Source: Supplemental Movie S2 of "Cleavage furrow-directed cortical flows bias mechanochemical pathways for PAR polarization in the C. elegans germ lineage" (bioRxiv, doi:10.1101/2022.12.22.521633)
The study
The authors ask how PAR polarity proteins become arranged in the early germline cells of C. elegans embryos, mainly P1, the smaller cell born when the zygote (P0) divides into AB and P1. PAR-3 is an anterior PAR protein that forms clusters at the cell cortex.

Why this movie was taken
To view cortical PAR-3 during P0 cytokinesis. HiLo imaging of the cell surface, two embryos side by side: left, mNG::PAR-3; right, mNG::PAR-3(S950A), which lacks the dominant site phosphorylated by the kinase PAR-1 (this phosphorylation inhibits clustering). Only PAR-3 is fluorescent. Colours are a rolling temporal code over 7 frames (LUT CET-L18), so they mark time, not different proteins; which colour is earlier is not stated. Bleach-corrected (histogram matching) and background-subtracted, so brightness changes over time need caution. Clock 0.0 to 182.5 s, 74 frames, about 2.5 s apart. Scale bar 10 µm. Anterior is not labelled.

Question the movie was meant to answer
How, if at all, do cortical PAR-3 clusters move and change in distribution as the zygote divides, and does this differ between the two forms?

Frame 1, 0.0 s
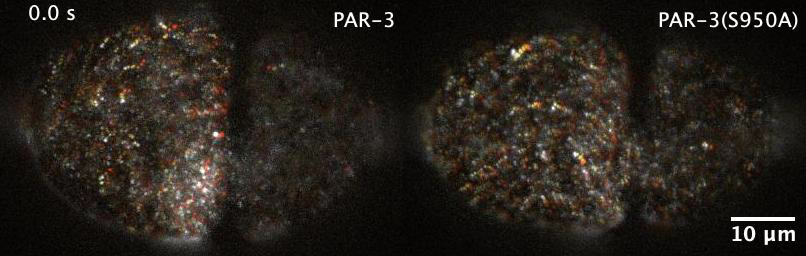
Two one-cell C. elegans embryos are splitting into AB and P1, and the only visible molecule is PAR-3 at the cell surface. PAR-3 oligomerizes into membrane-bound clusters that help recruit PAR-6 and aPKC. From earlier work, actomyosin flow carries these clusters toward the anterior in the zygote, and posterior PAR-1 phosphorylates PAR-3 to oppose clustering there. P1 must then polarize again for its own asymmetric division. Blocking the main PAR-1 site with S950A asks whether clusters that persist in the posterior can be moved and rearranged by the dividing cortex.

Cytokinesis is already under way: a furrow separates a larger domain, presumably future AB, from a smaller one, presumably P1. The dark gap is probably cortex that has dipped out of the imaging plane, so it does not show that PAR-3 is absent there. Wild-type PAR-3 is strongly asymmetric, with dense clusters in AB, especially along part of its furrow edge, and only faint signal with few clusters in P1. PAR-3(S950A) is also richer in AB, but many clusters remain across P1, as expected if PAR-1 cannot fully disperse them. Near the furrow, some wild-type clusters form short streaks across successive time points, suggesting movement, though a single frame cannot give its direction.

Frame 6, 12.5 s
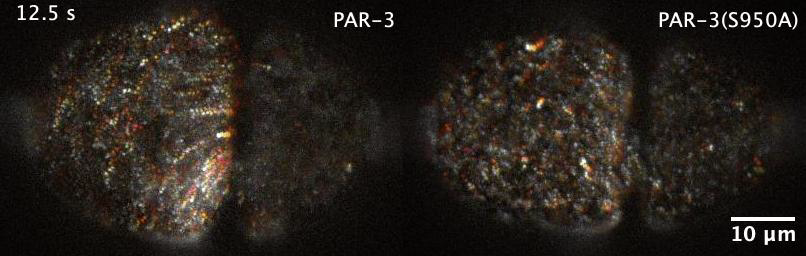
Both daughter cortices of the wild-type embryo are carrying PAR-3 clusters toward the cleavage furrow, which settles the direction left open earlier. In AB, clusters shift by roughly 3 µm in 12.5 s and trace long, nearly parallel paths running into the furrow, angled where the dense patch meets its edge. Neighbours moving together points to bulk cortical flow, probably drawn in by non-muscle myosin contracting in the ring, rather than diffusion. In AB this runs toward P1, opposite to the known anterior-directed flow that polarizes the zygote. Clusters farther from the furrow move less uniformly.

Wild-type P1 has few clusters, but its clearest one, beside the furrow, travels the other way, about 2 µm toward AB. Opposed movement on the two sides means the furrow is pulling both cortices in; the embryo is not simply drifting.

PAR-3(S950A) still clusters in both daughters. Its AB clusters also advance, more slowly and obliquely, toward the furrow and around the cell's circumference, and many leave short, round traces. The slower movement need not reflect the mutation, since these embryos may be at different moments of cytokinesis. Mutant P1 shows no clear overall movement yet.

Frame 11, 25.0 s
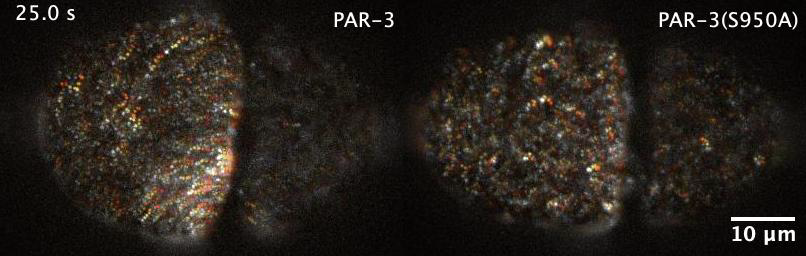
The wild-type AB cortex is still delivering PAR-3 clusters to the furrow, but those in the path farthest from the dense patch slow on arrival. A row of clusters that left a long path into the furrow shortens as its tail catches up, and one bright cluster at the edge shrinks from a streak to a nearly stationary spot, then vanishes by 25 s. It probably follows the membrane inward, out of the imaging plane, although disassembly would look the same. Around the dense patch the flow has not slowed: clusters run obliquely into the edge at roughly 10 µm/min, which would help build the patch.

Farther back in AB, clusters now trace long oblique arcs, so the flow is not purely toward the furrow. Rotational cortical flow, known in dividing C. elegans embryos and induced when they are compressed [PMC6803361], could add this sideways component; the mounting here is not stated. Wild-type P1's clear cluster keeps moving toward the furrow, reaching about 3–4 µm in all by 22.5 s.

PAR-3(S950A) clusters beside one part of the mutant furrow move quickly and obliquely at about 10–15 s, then the whole of AB becomes nearly still. Signal bridging the mutant furrow disappears, consistent with deeper ingression. Mutant P1 keeps its clusters, with at most a slight drift toward the furrow.

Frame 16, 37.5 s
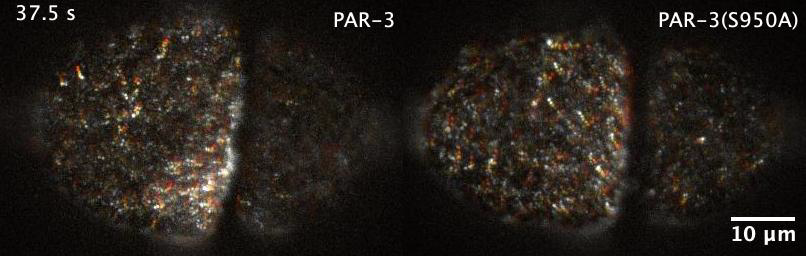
The furrow-directed flow in wild-type AB is coming to its end, late and abruptly rather than by gradual decay. Clusters in and beside the dense patch still run into the furrow at about 8–13 µm/min until roughly 35 s; their paths then collapse as trailing ends catch up with stationary leading ends. The arcs farther back shorten too. Contraction in the ring has probably eased, or tension across AB has evened out. By 37.5 s the patch's bright rim stays while the paths behind it shorten, so delivered PAR-3 is held at the edge or is folding inward with the membrane.

PAR-3(S950A) clusters in AB do the reverse: from about 30 s they draw out near the furrow into parallel, oblique paths that run toward the furrow and around the cell. Mutant P1 clusters beside the furrow move the opposite way along the embryo's axis, slowly, at about 2 µm/min toward AB, which argues against whole-embryo drift and suggests that the furrow draws in cortex from both sides. Mutant clusters can therefore move with a flowing cortex, and their earlier stillness more likely reflects timing. Neither P1 shows net enrichment, and wild-type P1 stays sparse, though clusters close to its furrow still trail toward it.

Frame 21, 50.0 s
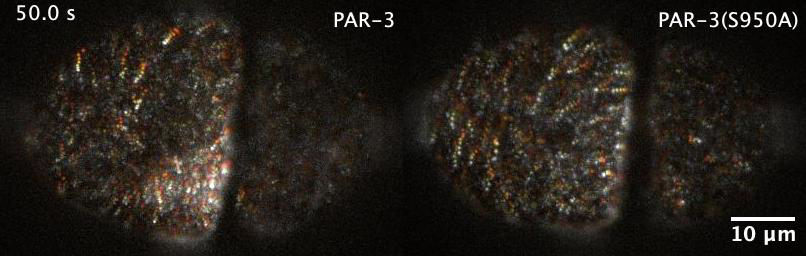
The mutant AB cortex has now launched a fast, coordinated flow that sweeps up PAR-3(S950A) clusters across much of the cell. From about 40 s, their compact traces draw out into long parallel paths, running mostly around AB's circumference far from the furrow and bending into it nearby, where they reach roughly 8–13 µm/min. This curved pattern fits pull toward the contractile ring combined with the rotational flow suggested earlier. S950A clusters therefore couple well to moving cortex, and the different onset probably reflects cytokinesis timing.

In wild type, only the furrow-directed part of the flow has faded. Away from the furrow, clusters keep advancing around the circumference, by about 2 µm in 12.5 s, and some paths lengthen again. The dense edge patch persists with short traces, so it is not simply dispersing as delivery falls.

Mutant P1 moves less than AB but is not still. Clusters beside the furrow and farther back shift about 1–2 µm toward AB, against AB's own flow, so the furrow draws cortex from both daughters while AB's large sweep is not shared across it. Wild-type P1 remains too sparse to judge as a whole.

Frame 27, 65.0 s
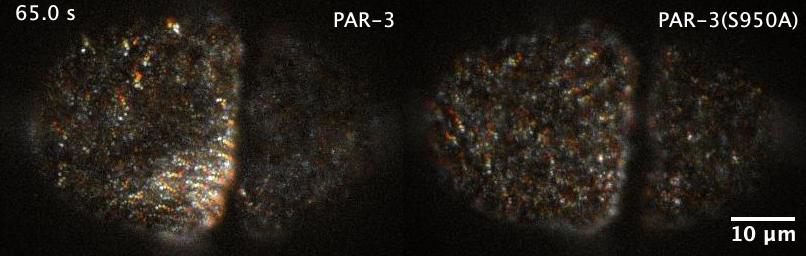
The wild-type AB cortex has resumed carrying PAR-3 toward the furrow. Within the dense patch, short traces running mainly around the circumference are replaced, from about 57.5 s, by parallel paths pointing at the furrow. The patch's trailing side moves about 1 µm that way, while AB's furrow edge advances by up to 1 µm into the dark gap. Clusters farther back in AB do not shift with it, arguing against drift of the whole embryo. Renewed pull from the ring is one explanation; AB's surface bulging toward P1 as the daughters press together is another, and both may act.

PAR-3(S950A) flow across AB has largely ended: its long paths collapse into compact traces by 60–65 s, with a few short streaks remaining at the pole far from the furrow. Movement is therefore episodic in both embryos, so a single flow at different cytokinesis stages is too simple an explanation for their differences.

Mutant P1 behaves differently, with slower but steadier movement. Its clusters continue toward the furrow: one in mid-P1 moves about 1.5 µm and one nearer the posterior about 2–3 µm, while P1's furrow-facing edge stays in place. Cortex in P1 is thus carrying PAR-3(S950A) away from the posterior. Wild-type P1 remains sparse, with a few clusters next to the furrow.

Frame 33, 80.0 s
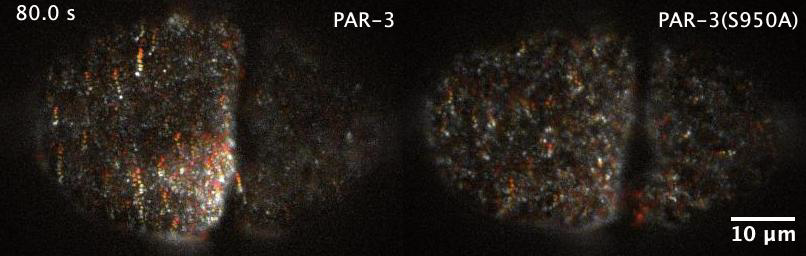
The wild-type AB cortex switches from pulling PAR-3 toward the furrow to carrying it around the cell's circumference. Furrow-directed paths in the dense patch collapse into compact spots by about 70–72.5 s. Long parallel traces then spread across AB by 80 s, with some clusters moving roughly 3–4 µm in 15 s. They all run from the patch side toward the opposite flank, and the patch's leading margin shifts about 2 µm that way, so the patch is being displaced, not simply dispersed.

Wild-type P1 joins in beside the furrow. A short row of its clusters trails obliquely toward the furrow edge and around the cell in AB's direction, the brightest sliding along the edge itself. Rotation therefore extends beyond AB and combines here with pull toward the furrow. In other work both halves of the dividing zygote turn the same way [PMC7394549], and compression induces such rotation [PMC6803361], so chiral actomyosin forces are a plausible driver, although rolling of the whole embryo could contribute.

PAR-3(S950A) clusters in AB stay mostly compact, and mutant P1's near-furrow clusters creep on toward AB. Fresh signal appears at one end of mutant P1's furrow edge by 77.5–80 s without long paths leading to it, so cortex entering focus, local clustering and short-range delivery all remain possible.

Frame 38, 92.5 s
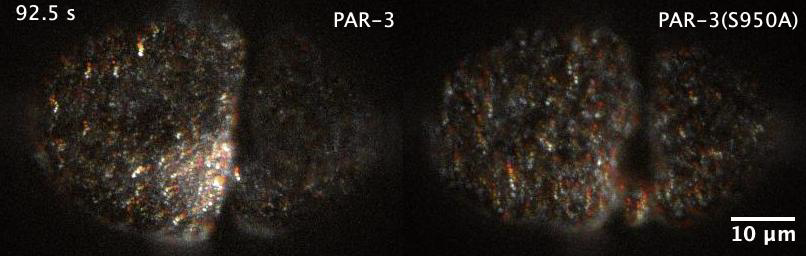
The wild-type AB cortex stops rotating PAR-3 around its circumference and, close to the furrow, pulls it inward again. Far from the furrow, long circumferential traces shorten as their tails catch up with slowed clusters. Beside the dense patch, clusters instead turn: from about 85–87.5 s their paths bend toward the furrow, advancing about 1–2 µm, and oblique streaks converge through the patch by 92.5 s. Local contraction near the furrow probably supplies this pull. The repeated alternation suggests pulses of furrow-directed and rotational flow, which would keep replenishing the patch. The bright cluster at P1's furrow edge also slows, so its motion may be coupled to AB's.

Mutant AB makes only modest, patchy circumferential movements until rotation builds on the flank beside the new signal. That PAR-3(S950A) signal at one end of the furrow persists and spreads, bridging the gap between the daughters. Cortices pressing together into focus could explain this as well as clustering. In mutant P1, short streaks on the bridged flank and in mid-P1 point toward the furrow, at about 2–4 µm/min, opposite to AB's furrow-directed movement earlier. Clusters are moving toward AB, though their overall distribution has barely changed. Wild-type P1 stays sparse.

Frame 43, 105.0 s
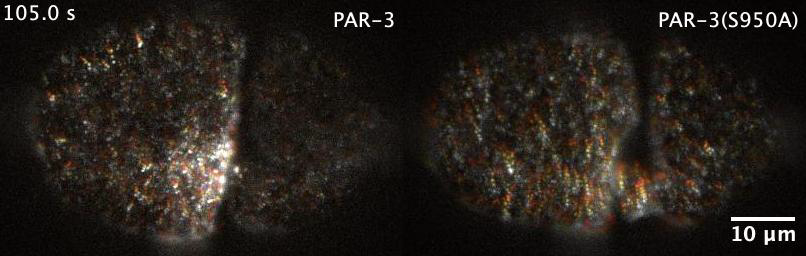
The mutant AB cortex is flowing again, carrying PAR-3(S950A) around its circumference. Compact traces beside the furrow, on the bridged side, draw out into parallel paths, some spanning roughly 3–4 µm by 105 s, while clusters elsewhere in AB move less. The paths run from the bridged flank toward the opposite one, at about 13–15 µm/min, as in the earlier wild-type rotation. This reverses the sideways component of the mutant's own first movements near the furrow, so the circumferential direction is not fixed within one division.

The bridge between the daughters moves too: its clusters form streaks parallel to those in AB. Flow bringing clusters around from the out-of-view flank now explains part of this signal, alongside cortex coming into focus. P1 flows as well, but obliquely: on its bridged flank clusters move both around the cell and toward the furrow, the furrow-directed part being about 2–4 µm/min. The two cortices thus share rotation while P1's also draws in toward AB.

Wild-type AB does the opposite. Its furrow-directed paths shorten into compact spots by 102.5–105 s, leaving a dense patch at the edge, so clusters brought in by this pulse appear to be largely retained. Wild-type P1 stays sparse, with a loose group of clusters on the flank beside the patch.

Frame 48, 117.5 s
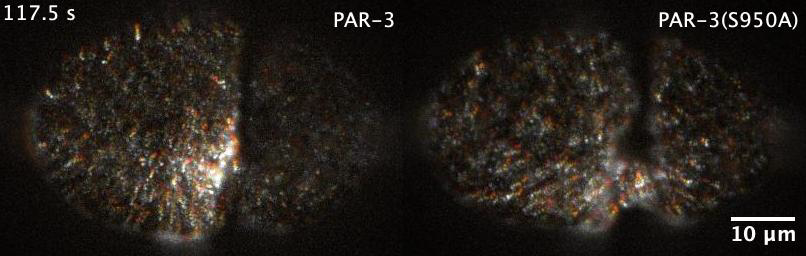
The mutant cortex turns from rotation to convergence, with PAR-3(S950A) paths now fanning around the bridge between the daughters. By about 110 s the circumferential traces beside the furrow shorten, and from then to 117.5 s oblique paths spread across the adjacent flank of AB, pointing toward the bridge.

P1 converges strongly too. Beside the bridge its clusters draw out into parallel oblique streaks running toward the bridge, angled as a rough mirror image of AB's, while clusters elsewhere in P1 move less. A drifting or rolling embryo would not give this mirrored pattern, so both cortices are probably being drawn toward their contact site by local contraction. This is the clearest sign yet that P1 cortex carries PAR-3(S950A) toward AB, extending the slower movement seen before. One mid-P1 cluster has now travelled roughly 5 µm from where it began, partly around the cell. P1's clusters are still spread over its whole surface, so transport has not yet become an obvious enrichment.

Wild-type AB flows again too: paths from the same flank and farther back fan toward the dense patch, which stays concentrated at the furrow edge. The bright cluster on P1's side is lost by about 115 s, and wild-type P1 remains sparse.

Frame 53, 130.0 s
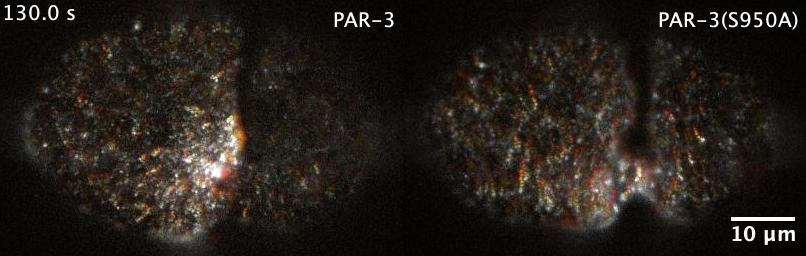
The wild-type pulse ends with PAR-3 packed more tightly against the furrow. Fanned paths in AB shorten into compact spots, while the edge of the dense patch bulges roughly 1 µm toward P1. Fresh signal appears first along this edge, then beside the brightest spot by 127.5–130 s. Because the edge advances as inward flow fades, AB's surface pressing against P1 or rising into focus is as likely as further cluster delivery. A few faint clusters become clearer on P1's adjacent flank, but P1 remains sparse.

The mutant cortex goes from convergence back to mainly circumferential movement. Oblique AB paths give way by 127.5–130 s to parallel traces around the cell, and P1 now forms similar traces, roughly parallel to AB's rather than mirrored. This suggests rotation shared by both daughters, although the embryo rolling inside its eggshell would look alike; the steady outline argues only against sideways drift. In P1 the movement starts on the bridged flank next to AB, where clusters have gathered, and signal in the AB-facing part of P1 begins to rise at about 130 s while the part near the posterior does not.

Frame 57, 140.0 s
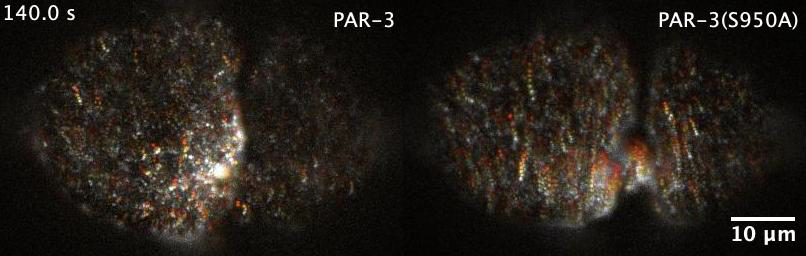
The mutant embryo's circumferential movement speeds up and now clearly involves both daughters. PAR-3(S950A) clusters draw out into longer, nearly parallel paths, some reaching about 4 µm, from the bridged flank toward the opposite one in AB and P1 alike. The bridge follows: its leading front pushes roughly 3 µm into the dark gap, while its brighter base and the notch behind move less. Shared rotational flow could sweep furrow cortex into view, though rolling of the embryo would give the same picture; further contact between the daughters may also extend the bridge.

P1's paths tilt: besides going around the cell, its clusters edge toward the furrow. They are concentrated in the AB-facing half of P1, where signal is now clearly above that near the posterior. The sweep of clusters out of the crowded bridged flank supplies much of this rise, so it need not come from furrow-directed flow alone, and cortex rolling into view could add to it.

Wild-type AB stays comparatively quiet. PAR-3 remains densest at the furrow edge, and the fresh signal by the brightest spot persists as a stable focus, suggesting retention there. Only isolated clusters travel far from the furrow, and P1 remains sparse, without a comparable AB-facing enrichment.

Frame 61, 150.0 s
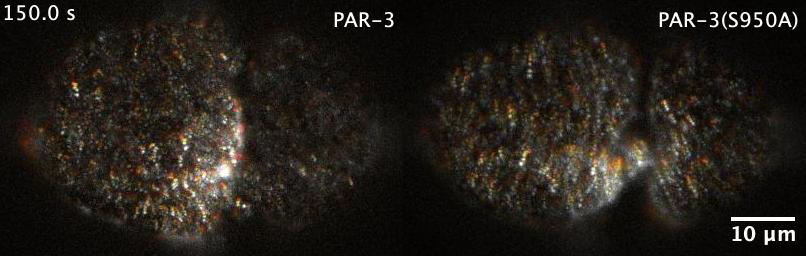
The mutant's shared rotation ends fast rather than fading: traces from AB and P1 still record about 15 µm/min in both daughters late in this interval, then shorten together. In AB the leading ends of PAR-3(S950A) paths stop while their tails keep catching up by about 2–3 µm. P1's long paths also break down into short oblique streaks. This near-simultaneous stop fits coupled cortices or the whole embryo ceasing to roll. The bridge's leading front stalls too, while the notch behind it closes by about 2 µm and the bridge narrows. That argues for contact-site cortex being carried around the cell more than for the bridge simply extending.

The rotation leaves mutant P1 rearranged. Clusters are now densest in its AB-facing half and thin out toward the posterior, about twice as strong near the furrow as far from it, whereas at the start the two differed much less. P1's clusters also ended their sweep slightly closer to AB than they began it.

Wild-type AB becomes somewhat more active: short parallel streaks appear on the flank beside the dense patch, perhaps the start of another pulse, while the patch stays at the furrow edge. Diffuse new signal at AB's far pole is probably surface changing shape or entering focus, since no paths lead there. Wild-type P1 remains sparse.

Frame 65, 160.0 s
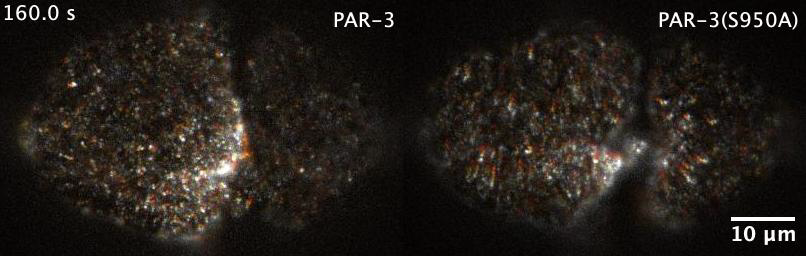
The wild-type AB cortex adds PAR-3 to its furrow edge in another brief, modest convergence. The short flank traces tilt toward the dense patch around 155 s, then become mostly compact by 160 s, while fresh signal lines the edge as it bulges up to 1 µm toward P1. Clusters far from the furrow barely shift, so local pull or AB's surface pressing against P1 fits better than embryo drift. A few more faint clusters become visible in P1, but surface entering focus or bleach correction could explain that, and P1 remains sparse.

The mutant's shared rotation has stopped: PAR-3(S950A) traces collapse into compact spots in both daughters by about 155–157.5 s. By 160 s short parallel streaks reappear on AB's flank and oblique ones in P1 beside the bridge, perhaps a new pulse. The bridge dims to a small focus while AB's adjacent edge stays bright, consistent with furrow membrane leaving focus. Mutant P1 keeps the bias it gained: clusters in its AB-facing half stay stronger than those near the posterior even with the flow paused, so this is not just a feature of moving streaks.

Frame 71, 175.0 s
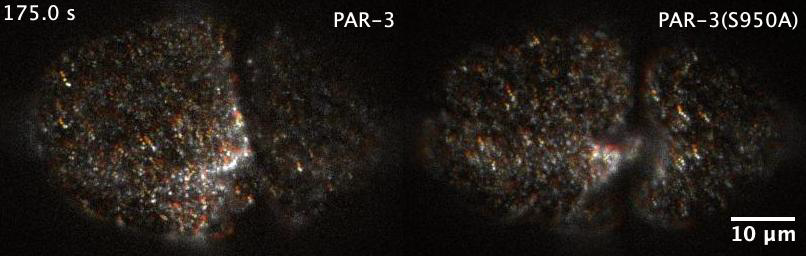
Mutant P1 cortex now moves its PAR-3(S950A) clusters more coherently across the cell than AB does. From about 165 s they draw out into parallel oblique paths and stay that way, advancing about 1–2 µm, while AB's streaks largely shorten apart from a circumferential group on its flank. P1's paths run around the cell and toward the furrow in roughly equal measure, at about 3–4 µm/min toward AB. Because the daughters now move in different directions, whole-embryo rolling is a weaker explanation than flow in P1's own cortex, perhaps pulled toward the ring or contact site. Nearly every cluster that can be followed beside the furrow goes toward AB, so this movement maintains the stronger PAR-3(S950A) signal in P1's AB-facing half. The bridge fades to a diffuse haze, consistent with furrow membrane sinking out of focus.

Wild-type AB keeps PAR-3 at its furrow edge, which advances about 1 µm as its brightest band thins and fresh spots appear on the adjacent flank. Signal at AB's far pole recedes, probably through a change in cell shape or focus. Wild-type P1 remains sparse; its clearest clusters creep around the cell, with little movement toward the furrow.

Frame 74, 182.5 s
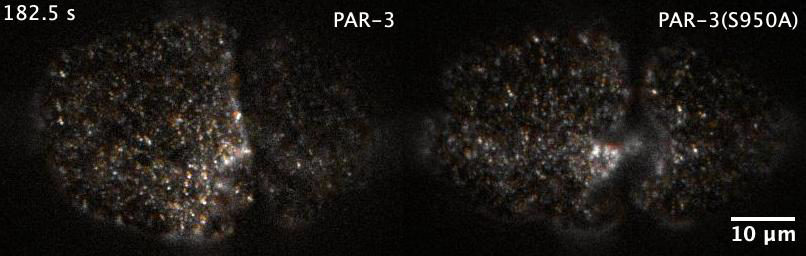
Both embryos end the movie with little visible PAR-3 movement, but the shortening paths say little about flow. Each frame overlays seven time points, and over the last few frames overall brightness falls and late-time signal disappears in both embryos, as expected if the window runs out of frames. Paths would then shorten even if flow continued, so I would not read this as a stop.

Mutant P1 ends with PAR-3(S950A) clusters across its surface, but stronger in the AB-facing half than toward the posterior. That side will be P1's anterior, so clusters that escape PAR-1 control have been left where anterior PAR proteins will later be needed. Posterior cortex curving out of focus could exaggerate the gradient.

The wild-type AB cortex holds PAR-3 near the furrow: a bright focus stays at the edge and spots within the dense patch barely shift, while the diffuse band between them fades. Edge membrane leaving focus could explain the fading, as could cluster loss or the shorter window. Wild-type P1 remains too sparse to show an enrichment, though its few clusters earlier moved toward the furrow as the mutant's did. The mutation therefore makes a transport visible that wild-type P1 probably shares; it does not show that flow itself changes.

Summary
PAR-3 forms membrane-bound clusters that the contractile actomyosin cortex can carry, while PAR-1 phosphorylation limits clustering in the posterior. As the zygote divides, wild-type PAR-3 stays concentrated in presumptive AB, with a dense patch along one part of its furrow edge; presumptive P1 stays sparse. PAR-3(S950A) clusters populate both daughters from 0 s.

The furrow draws in clusters from both sides. In AB this comes in episodes of roughly 5–15 µm/min: wild type at about 5–37, 58–72, 88–104 and 115–135 s, with strong circumferential movement around 75–92 s; mutant at 10–15 and 30–57 s. In P1 it is slower but more persistent. Mutant P1 clusters beside the furrow move toward AB at about 1–4 µm/min in every part of the movie, and some travel 4–6 µm. From about 90 s mutant clusters also rotate around the cell, converge on a bridge between the daughters near 117–125 s, and rotate again in both daughters until about 152 s. By then the AB-facing half of mutant P1 holds about twice the cluster signal of its posterior part. Pulsed contraction and chiral flow are likely drivers, but myosin was not imaged.

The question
Answered for movement, partly for the difference. Clusters move mainly by coordinated flow into the cleavage furrow from both AB and P1, with circumferential flow added. Opposed directions on the two sides at the same time (12.5 s in wild type; 50 and 117.5 s in the mutant) rule out simple drift. In mutant P1 this transport goes with a redistribution toward AB, P1's future anterior: near and far signal differ little until about 120 s, then by roughly twofold at 150–175 s. Circumferential sweeping from the crowded bridged flank supplies much of that rise, and posterior cortex leaving focus may exaggerate it. Wild-type P1 shows no such gradient, but its few clusters beside the furrow also move toward it (0–22 and 60–120 s). The clear difference is therefore how many clusters P1 has to transport. With one embryo each and unmatched timing, a difference in the flow itself cannot be established.

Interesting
1. Furrow-directed and circumferential movements alternate, especially in wild-type AB, and the mutant's sideways component reverses between about 45 and 90 s. Compression is known to add rotational flow to the furrow-directed flow of the dividing zygote [PMC6803361], and zygote-type divisions rotate as a whole [PMC7394549], so mounting may shape this. I am confident in the alternation, less so in the cause. Track clusters alongside NMY-2 in embryos mounted with and without compression.

2. PAR-3 accumulates along only part of the furrow: the wild-type AB patch and, from about 80 s, the mutant bridge. One-sided ingression or daughter contact could focus flow there, or the surface could simply lie in focus. In compressed embryos, actomyosin gathered on a bulging side is also swept across the flat surface as a front [PMC6803361]. The location is clear, its cause uncertain. Image a membrane marker with PAR-3 in full volume and compare many embryos.

3. Furrow flow may give newborn P1 a PAR-3-rich anterior side before it polarizes again. The transport is clear here; whether it matters is a guess. Test whether PAR-3 on the furrow membrane exceeds a general membrane marker, whether blocking or reorienting furrow flow shifts P1's polarity, and whether sparse wild-type clusters suffice.

